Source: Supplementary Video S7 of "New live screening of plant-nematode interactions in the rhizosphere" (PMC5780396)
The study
The authors develop live assays for free-living nematodes (FLN) around plant roots, combining transparent soil (Nafion particles in a liquid of matching refractive index), a label-free light-sheet biospeckle method for locating nematodes, and confocal microscopy for close-up views.

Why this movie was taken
It is one of the confocal time-lapse examples of FLN in transparent soil. Nematodes from a mixed assemblage extracted from local field soil (species not given) are filmed among tobacco roots in a glass-slide chamber, with Ludox TMA, a silica colloid, as the matching liquid. Single panel, greyscale, apparently transmitted light; no fluorescent marker is visible and no stain is stated for this movie. Recording was continuous with a fast resonant scanner. Scale bar 250 µm. The frame interval is not given, no clock is printed, and many frames in the file are repeats.

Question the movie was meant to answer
What does a live nematode do around a plant root in soil-like conditions, and how much detail of animal and root can be resolved?

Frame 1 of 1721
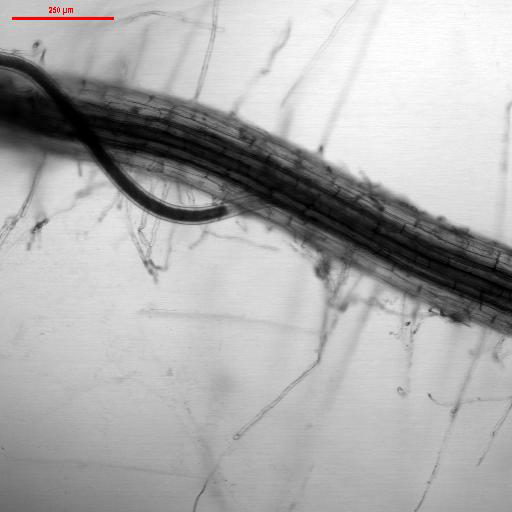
A free-living nematode lies across a tobacco root in a rhizosphere model, bent into a smooth S-shaped curve that fits an undulating posture, although one frame cannot show whether it is moving. Nematodes generally crawl by alternately contracting dorsal and ventral longitudinal muscles against a pressurised body cavity and elastic cuticle. Bending waves become thrust only when the flanks push on something, here potentially the root, its hairs or soil particles.

The animal is roughly 40 µm wide, with more than 0.7 mm of body in view and the rest outside the field. Its dark core is most likely intestine packed with storage granules, enclosed by a paler body wall. That core stops abruptly, and a clear, tapering end continues over the root margin. This is probably the pharyngeal region and head, though a clear tail is possible until mouthparts or travel direction settle it.

The root shows elongated cell files around a dense central region, probably including the vascular stele. Epidermal cells extend hairs, which enlarge the absorbing surface and form a thicket around the animal. Roots also release carbon that feeds microbes, potential food for many free-living nematodes. The recording tests how the animal uses this habitat; no feeding or penetration is visible yet.

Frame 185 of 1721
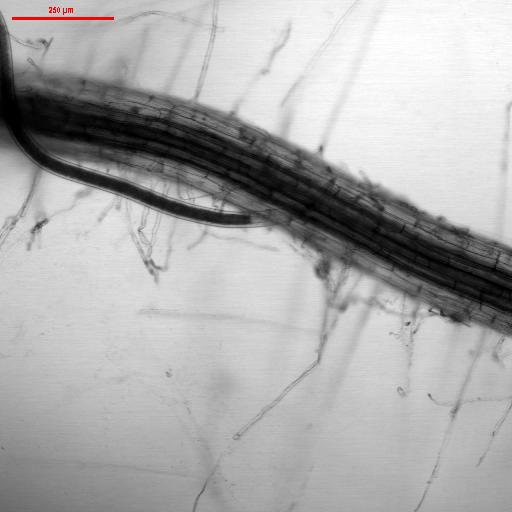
The nematode is crawling forward along the root, but with heavy slip: its bending wave runs back down the body far faster than the body advances. The deep bend just behind the clear end does not fade. It keeps its curvature while travelling about 400 µm tailward along the trunk, and it reaches the place where the body crosses the root. In the surroundings that bend slides back some 350 µm, while the front of the dark intestine advances only about 60–70 µm. The trunk it leaves behind straightens along the root margin, and a new shallow bend of the same sense starts at the front. The root and most hairs hold still, so this is the animal's own movement.

Body-wall muscles are probably relaying contraction from segment to segment. With perfect grip each bend would stay in place while the body threaded through it, so the liquid and hairs give only partial purchase. A few loose filaments near the trailing body shift as it passes.

A wave that travels away from the clear end, with progress toward it, supports reading that end as the head. No feeding or root entry is visible.

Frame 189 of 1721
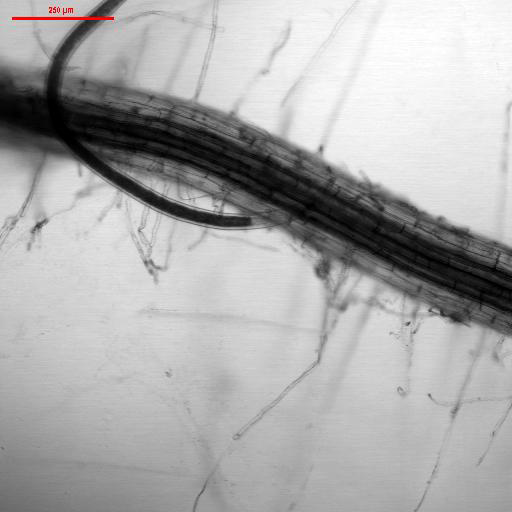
The nematode swings its trunk while its front stays put. The S-shaped posture opens into one broad C around the near side of the root, and the place where the body crosses the root moves about 100 µm back toward the clear end. Most of this happens in one abrupt step, perhaps a gap in the recording, followed by a smaller drift. The dark intestine's front barely shifts, so this stroke yields no forward progress.

The bend that had travelled down to the crossing deepens there and moves slightly farther tailward, while the shallow counter-bend in the trunk disappears. Longitudinal muscles on the inner side of the C therefore probably dominate while the opposite side lengthens. Loose filaments beside the trailing trunk are displaced as it sweeps past, but the root holds firm.

The crossing gives back much of its earlier backward shift here, so part of that shift was sideways swinging of the rear. The clear end, traceable as a faint outline over or under the root, keeps its place; no mouthpart action or entry is visible.

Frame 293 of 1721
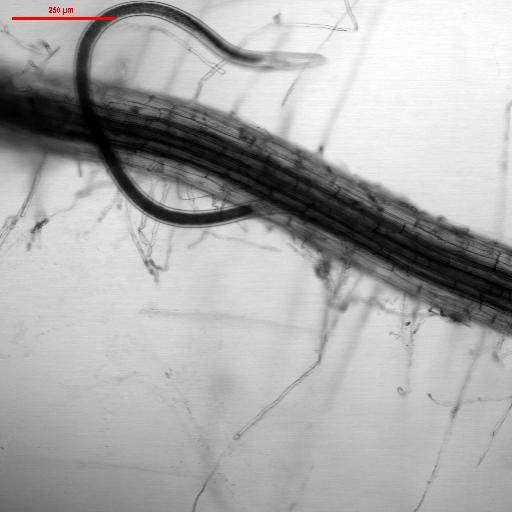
The nematode keeps passing bends tailward while it folds its long trunk into a near-complete loop, again without clear net travel. The bend beyond the root crossing moves back by roughly 80 µm along the body. A second bend of the same sense, behind the clear end, more than doubles its curvature and shifts back about 130 µm. The dark intestine's front ends only about 30 µm from where it began. Muscles on the inner side of the loop probably stay shortened while the contraction spreads rearward, and an opposite bend near the free end completes the S.

The clear end is not still: its outline can be followed across the root, sweeping back more than 100 µm toward the near margin. At the other end, the tapering free end enters the field, with about 150 µm of clear tissue beyond the intestine, and swings some 130 µm toward the root. Clear tissue at both ends means clarity alone cannot identify the head, but bends that repeatedly run away from the root-side end favour it.

The trunk beyond the root pushes a root hair over, and it stays kinked. Feeding cannot be inferred.

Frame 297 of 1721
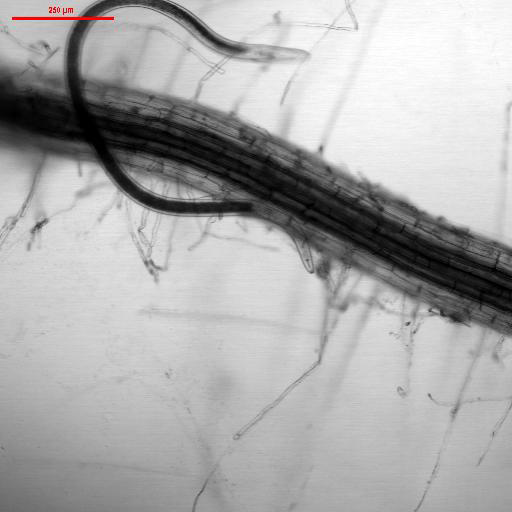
The nematode swings its root-side end out from the root margin, showing that this end is mobile and not fixed in the tissue. A clear, blunt-tipped end now curves away from the root among the hair bases, while the nearby dark intestine hardly advances. The trunk next to it straightens and shifts about 30 µm closer to the root, and the free end pulls back about 40 µm. This looks like local bending plus a shift of the whole loop; muscles on opposite sides probably act at the loop and at the tip.

The root and hairs may still give passing support, but nothing holds this end. With both ends exposed, the animal measures roughly 1.5 mm. The root-side clear region is longer (about 220 µm, against 155 µm) and begins abruptly, whereas the intestine narrows toward the free end. A dark spot also lies on the midline about 33 µm behind the root-side tip, where the base of the mouthparts could sit. Together these favour pharynx and head at the root and tail at the free end. The head, if so, may be probing, but no mouthpart action is visible.

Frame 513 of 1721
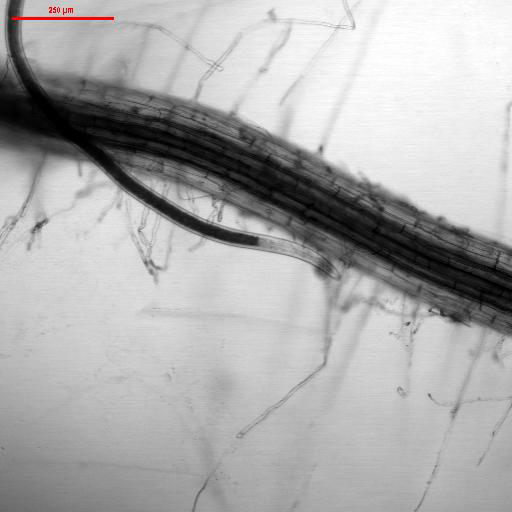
The nematode sweeps its root-side end out into open liquid and back to the root, tracing a bending wave that starts at that end. The clear end first swings about 160 µm off the root. Its tip then curls back rootward, and that bend passes through the clear region into the intestine-filled trunk. By now the tip bends the opposite way, against a cluster of hair bases.

In open liquid this end shows its mouthparts: as it returns to the hairs, a dark median rod about 33 µm long runs back from the tip to a spot on the midline. It resembles a stylet, the hollow feeding spear of many plant- and fungus-feeding and omnivorous nematodes, though a narrow mouth cavity is not excluded. The free end shows no such rod, so this is very probably the head. Plant-feeding lance nematodes have stylets this long, with basal knobs (PMC8015359), and some dorylaims have spears of similar length (PMC8015317); the species here remains open.

The stroke gains little ground: the intestine's front shifts about 85 µm, mostly sideways, while the presumed tail swings out of view as the loop opens. A long hair beside the tip shifts about 15 µm, so contact is likely, but I see no stylet thrusting, feeding or root entry.

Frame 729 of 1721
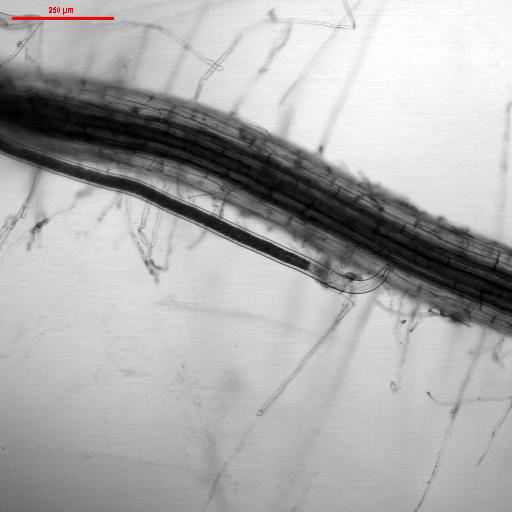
The nematode gains ground and then searches from nearly the same spot. Its trunk, which lay across the root, swings down to run beside it while the intestine's front slides about 150 µm along the root. After that the front mostly shifts sideways, about 50 µm away from the root. The trunk ends nearly straight, probably because opposing body-wall muscles are close to balanced there while the front end bends strongly on its own.

The presumed head first bends away from the root, its tip blurring as it probably leaves the focal plane, then reverses and curls back until the tip overlaps the root margin. This stroke drags a long root hair: its original kink straightens out and its outer part shifts about 75 µm. Hair contact is now clear, and hairs bend instead of giving firm purchase.

The tapering, presumed tail briefly reappears beyond the root, so the body probably still passes across it outside the view. Independent bending of the clear end fits head-led searching. Its outline stays traceable over the root margin, giving no evidence of entry or feeding.

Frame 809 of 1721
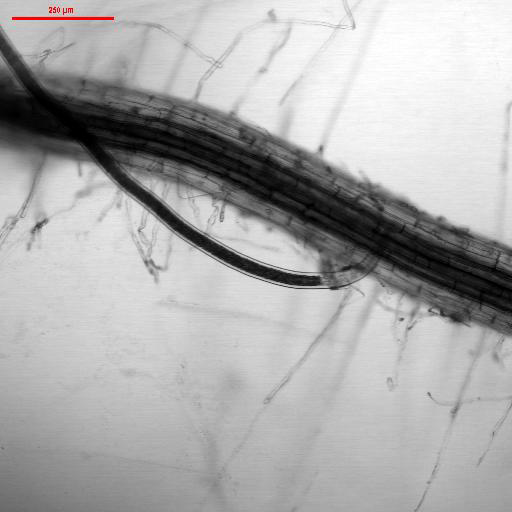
The nematode passes the bend at its presumed head back into its trunk and gains a little ground. The nearly straight trunk bows away from the root by about 50 µm in its front half. The rear half swings the other way by about 130 µm, until it again crosses the root and emerges on the far side. The swing is gradual, turning about a stretch of trunk near a tuft of hairs that barely moves.

Longitudinal muscles along the root-facing side of the bowed front probably shorten in turn from front to rear. That direction fits a forward wave and supports head-at-root, without proving it. The intestine's front advances only about 40 µm along the root and shifts about 20 µm outward, so much of the effort still goes into sideways swinging.

The clear end reaches farther over or under the root, where its tip becomes hard to trace. The long hair beside it shifts another 30 µm, showing that the contact still moves it. Overlap alone does not show entry or feeding.

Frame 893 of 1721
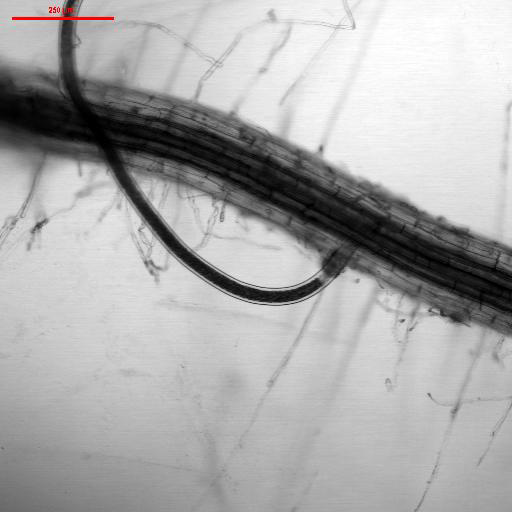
The nematode passes the bend from its presumed head into its trunk and deepens it there, with almost no travel. The tightest curve, which lay mostly in the clear end, now sits about 90 µm behind the front of the intestine. The loop bows some 60 µm farther from the root, yet the intestine's front stays almost in place. That front section turns from running beside the root to pointing steeply into its margin. Muscles on the root-facing side probably stay shortened while the contraction spreads backward.

Behind the root, the trunk swings about 75 µm at the crossing and turns upright, curling the opposite way at the edge of the field, which restores the S. The dark core narrows there, consistent with the tail lying just out of view. A bending wave that slides back past a stationary body means thrust is mostly lost to slip.

The long hair is drawn about 40 µm rootward as the head end turns, so contact continues. The clear end is faint against the root, but a moving outline of its full length, about 230 µm, can be followed across it almost to the far cortex. It is passing over or under the root as a whole, with no sign of entry.

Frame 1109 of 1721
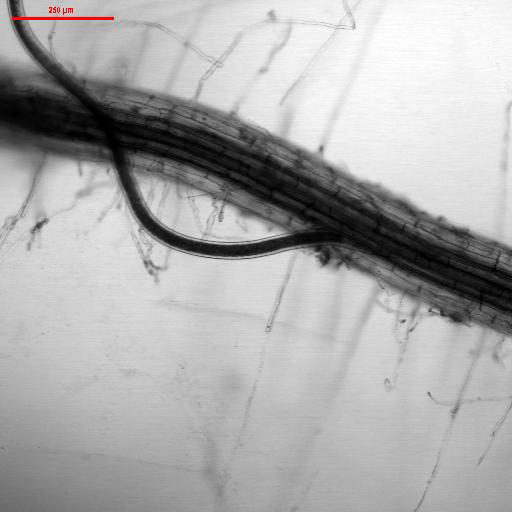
The nematode swings its presumed head round to lie along the root while a bending wave runs far back down its body, but it gains little ground. The head had pointed across the root; its faint outline now runs lengthwise over or under the tissue, the tip having moved about 165 µm. Just behind it the trunk bends the opposite way. The main rootward bend travels about 375 µm tailward along the body, so the loop flattens, and the rear counter-bend beyond the root also shifts back and outward. A new opposite bend at the leading end fits a forward wave with the head at the root.

The dark intestine moves some 110–120 µm sideways, overlapping the root's cortex, but its front makes no clear advance along the root. The length of trunk on the near side stays the same and the root crossing shifts only about 30 µm headward, so most of the wave is lost to slip.

The long hair is drawn some 130 µm rootward, quickly at first and then steadily, so it is probably caught on the moving body. Passage over or under the root explains the overlap; neither entry nor feeding is shown.

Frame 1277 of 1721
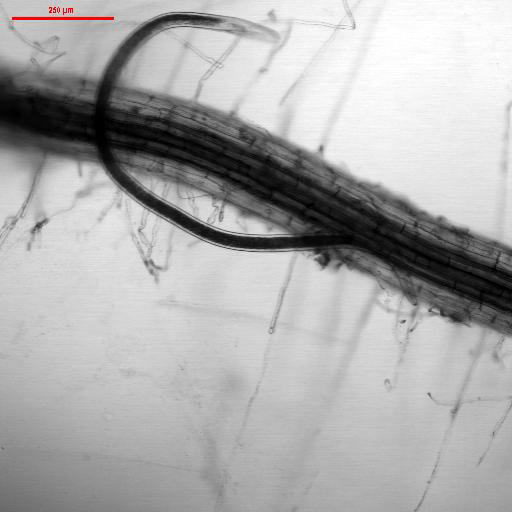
The nematode passes a large bend down its trunk and out into its presumed tail. The bend's peak moves about 200 µm tailward along the body, from the near margin to the root crossing, while bending of the same sense spreads on to the far side. Muscles along its inner side probably shorten in sequence from front to rear, while those behind switch sides. The outward-curving rear section first turns upright, then hooks over, bringing the tip into view.

The exposed end again tapers, with about 145 µm of clear tissue beyond the narrowing intestine. Bending that reaches this end last supports it being the tail.

The crossing shifts only about 10–20 µm and the length of trunk on the near side hardly changes. The front of the intestine creeps about 30 µm along the root early on, so forward gain is slight. The sweeping rear leaves hairs crumpled behind it. At the front, the faint outline of the head swings from lying along the root back out to its near margin, where hairs are displaced as the tip arrives. Neither feeding nor entry is visible.

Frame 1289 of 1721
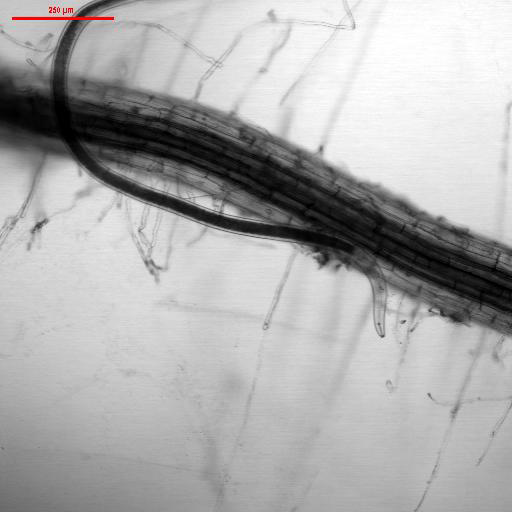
The nematode straightens abruptly against the root: its front holds its place while the rear is pushed back and the head swings into open liquid. The root crossing shifts about 90 µm away from the head while the presumed tail leaves the view. The near-side trunk flattens against the root, and its length grows by about 60 µm. Yet the front of the intestine does not retreat along the root; it only shifts about 20 µm outward. The flattening loop therefore drives the rear backward, which could be active extension or passive slip, and the rear slides broadside instead of following the tail.

The clear end emerges among the hairs and its tip moves about 100 µm, probably by local muscle bending. It measures about 235 µm, matching the end I took as head and pharynx. It again shows a dark median rod from the tip to a basal knob about 33 µm behind it, very like a stylet, so this end is the head. The hairs it displaced partly spring back.

The end slips out freely and intact, which argues against it having been embedded in the root. No stylet thrust or feeding is visible.

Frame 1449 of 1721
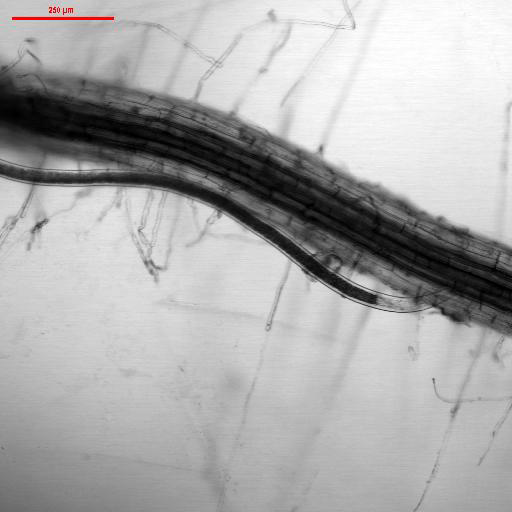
The nematode gains ground by launching a new bend at its presumed head and passing it back along the trunk. The head first pushes out from the root, then its tip curls back rootward to overlap the margin. Meanwhile the preceding bend, which curves the opposite way, shifts tailward along the trunk by more than 300 µm. Dorsal and ventral muscles are probably alternating from front to rear, as in forward crawling.

The front of the intestine moves about 80 µm outward first, then slides along the root for a net gain of about 100 µm. The rear sweeps back broadside across the root and leaves the view, so the trunk now runs almost wholly beside it in a shallow S. Rear slip therefore continues, though the root edge and hairs may give the flanks more purchase in this posture.

A hair clump that lay outside the trunk ends up crumpled on its root side as the body moves past. The head again overlaps the root, without evidence of feeding or entry.

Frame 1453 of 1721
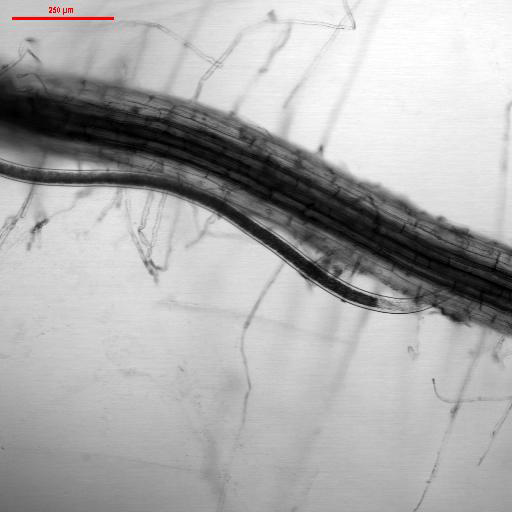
The nematode is continuing the same bending wave without advancing. Its mid-trunk eases about 20 µm away from the root and opens a narrow gap there, while the front of the dark intestine moves by only a few micrometres and the rear stays put. The outward bend behind the head thus spreads slightly tailward, probably as longitudinal muscle contraction passes back along the root-facing side.

The clearest effect is on a root hair. The stretch emerging from under the trunk swings about 55 µm tailward and develops a sharp knee, while its far end barely moves. The trunk has probably pushed or dragged it, also turning it into the focal plane. A curled hair trapped between trunk and root changes shape too, perhaps as it is released. A hair that yields this far takes up part of the stroke and gives poor purchase, which fits the lack of progress. The head still overlaps the root margin, with no sign of entry or feeding.

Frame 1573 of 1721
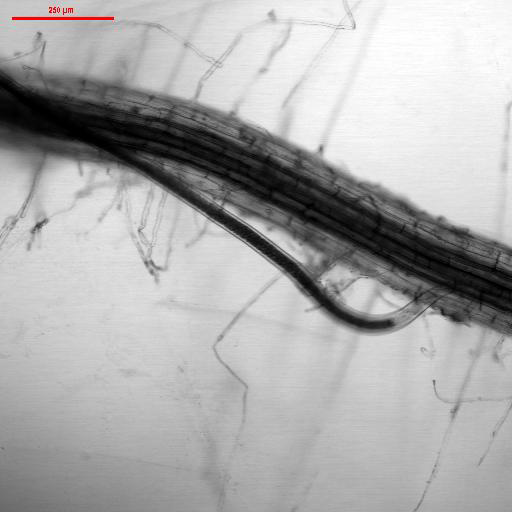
The nematode gains modest ground while passing the rootward bend at its presumed head back into the intestine-filled trunk. That bend lay mostly in the clear end; it now deepens around the front of the intestine, which advances some 65 µm along the root and bows about 30 µm away from it. Muscles on the root-facing inner side probably shorten progressively farther back, as in the earlier forward strokes.

The rear pays for this in slip. The trunk behind the bend straightens and swings steadily broadside by about 200 µm, until it again crosses the root and disturbs hairs on the far side.

The knee of the long hair moves roughly another 80 µm tailward, mostly early, then holds its new shape while the trunk keeps moving, so contact there has probably eased. A hair stub emerges outside the trunk as the bend deepens. The front blurs at the end, suggesting movement in depth. The head still overlaps the root margin, without evidence of entry or feeding.

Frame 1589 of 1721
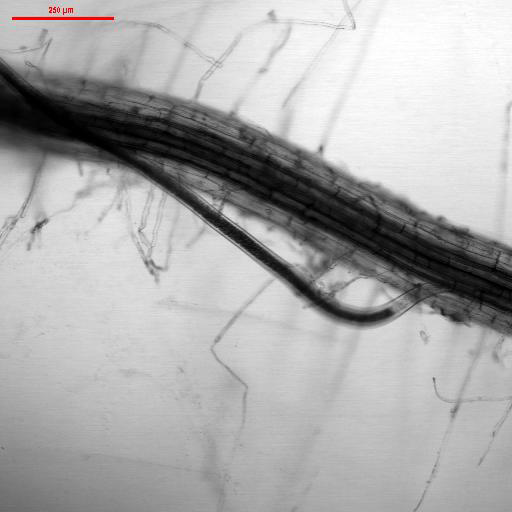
The nematode passes back the rootward bend behind its presumed head without easing it, and this part of the stroke brings no clear forward gain. The bend stays as deep as before while it shifts roughly 25 µm tailward and begins to involve the trunk farther back. The front of the intestine is carried about 25 µm toward the root instead of farther along it. Contraction on the root-facing side is therefore probably being held and spreading rearward. Beyond the root crossing, the rear keeps swinging broadside by another 30 to 40 µm, disturbing hairs on the far side, so slip persists.

The clear end straightens where it meets the root margin and may be starting the opposite bend that would open the next forward wave; its overlapped tip is too hard to trace to be sure. A small curled hair beside it is drawn about 25 µm rootward, probably by contact with the head end, while the long hair's knee barely moves. There is no sign of feeding or entry.

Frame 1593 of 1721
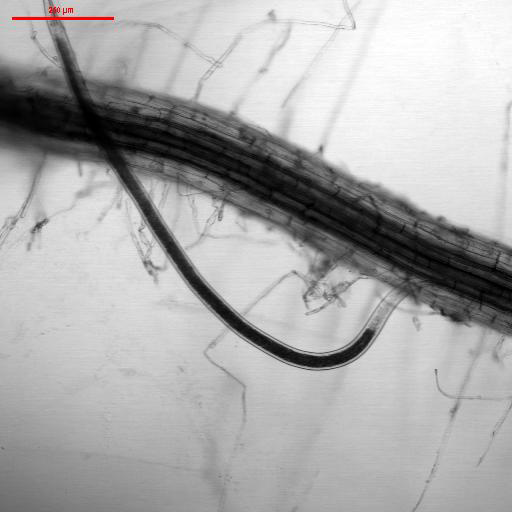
The nematode sharply deepens the rootward bend in its trunk, extends it tailward, and draws its rear in toward the root, without clear forward gain. The loop bows about 150 µm farther from the root, and the bending now takes in trunk that was nearly straight. Most of this comes in one abrupt step, perhaps a gap in the recording, so I cannot judge its speed. Longitudinal muscles on the root-facing side have probably shortened over a longer stretch.

The intestine's front moves about 65 µm, mainly outward, while the head still overlaps the margin and may act as a loose pivot. Behind, the root crossing shifts about 100 µm headward and the rear swings upright. It exposes the tapering, clear presumed tail beyond the narrowing intestine.

The trunk also comes into sharp focus as it uncovers a crumpled tuft of hairs, so it has probably shifted in depth and cleared them. There is no sign of feeding or entry.

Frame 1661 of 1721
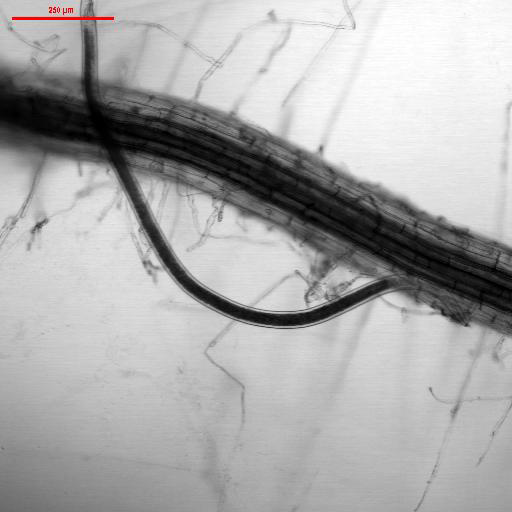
The nematode bends its presumed head back toward the near edge of the root as the trunk loop flattens and its bend travels tailward. The head's outline, which had overlapped the root, swings round by about 120 µm until its tip reaches the margin among the hairs. The clear end thus curves the opposite way from the trunk, so muscles on the outward-facing side have probably taken over there, as in the earlier forward strokes.

The front of the intestine moves steadily by 120–140 µm, but almost all of it is toward the root; it gains nothing along the root. The main bend moves about 120 µm tailward along the body and loosens to about half its curvature. The root crossing moves little and the near-side trunk keeps roughly its length, so the loop is opening sideways, with little of the rear threading after it. Beyond the root, the rear swings upright, still showing its clear, tapering end and leaving crumpled hairs behind.

A curled hair tip beyond the head shifts about 45 µm late in the stroke, as the head tip arrives there. The head stays traceable over the root edge, without evidence of entry or feeding.

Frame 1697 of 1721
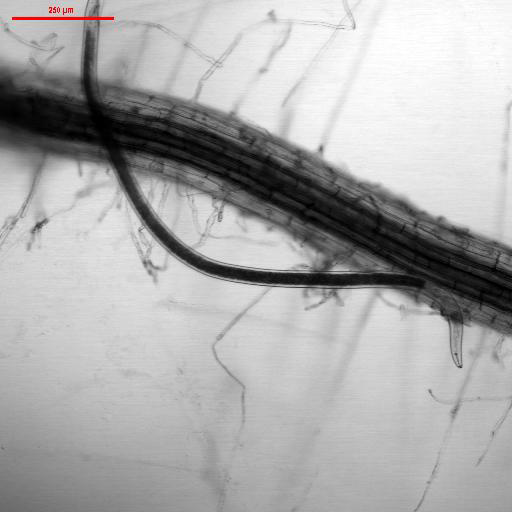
The nematode gains ground by opening its trunk loop, while its presumed head curls out of its overlap with the root. The intestine's front slides about 70 µm along the root, into the margin. The rootward-curving bend moves tailward, leaving the front half nearly straight. Ahead of it, the clear end bends the opposite way, probably because outward-facing muscles have contracted as the next forward wave begins.

The blunt tip emerges over a succession of frames and ends about 100–120 µm off the root edge. The clear end measures close to 230 µm, matching the presumed pharynx. The tip again shows the stylet-like rod, with a basal knob about 33 µm behind it, so this is the head. Its free, intact reappearance argues against entry.

The root crossing barely moves, but the tail's clear region draws in some 20 µm, so the rear threads forward slightly. The trunk sweeps across a hair clump, leaving its tips on the outer side, and drags the long hair's knee about 20 µm headward. I see no stylet thrust and no feeding.

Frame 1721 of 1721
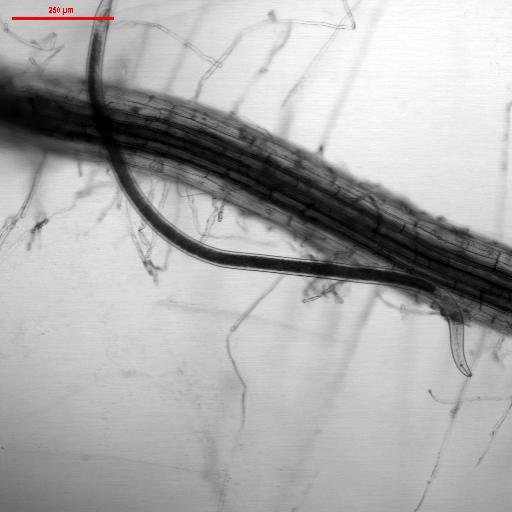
The nematode keeps its forward stroke going and gains a little more ground. The front of its intestine and its blunt tip each advance about 30 µm, steadily. The base of the exposed clear end hardly shifts sideways, so the front threads through its own bend. Hair bases and the root edge there probably give it purchase.

The outward bend now includes the front of the intestine, while the tip starts curving back rootward. Dorsal and ventral muscles have probably begun alternating again for the next wave, which fits forward crawling led by this end.

The main trunk bend shifts some 40 µm tailward and rootward. The far-side rear swings about 30 µm sideways without clearly drawing in, so loop opening probably supplies most of the gain. The long hair's knee moves another 40 µm headward, probably dragged by the trunk.

The recording ends with halting, slip-prone crawling and head sweeps resolved. The stylet-like rod and its basal knob are visible in the exposed head, but no thrust, feeding or root entry is seen.

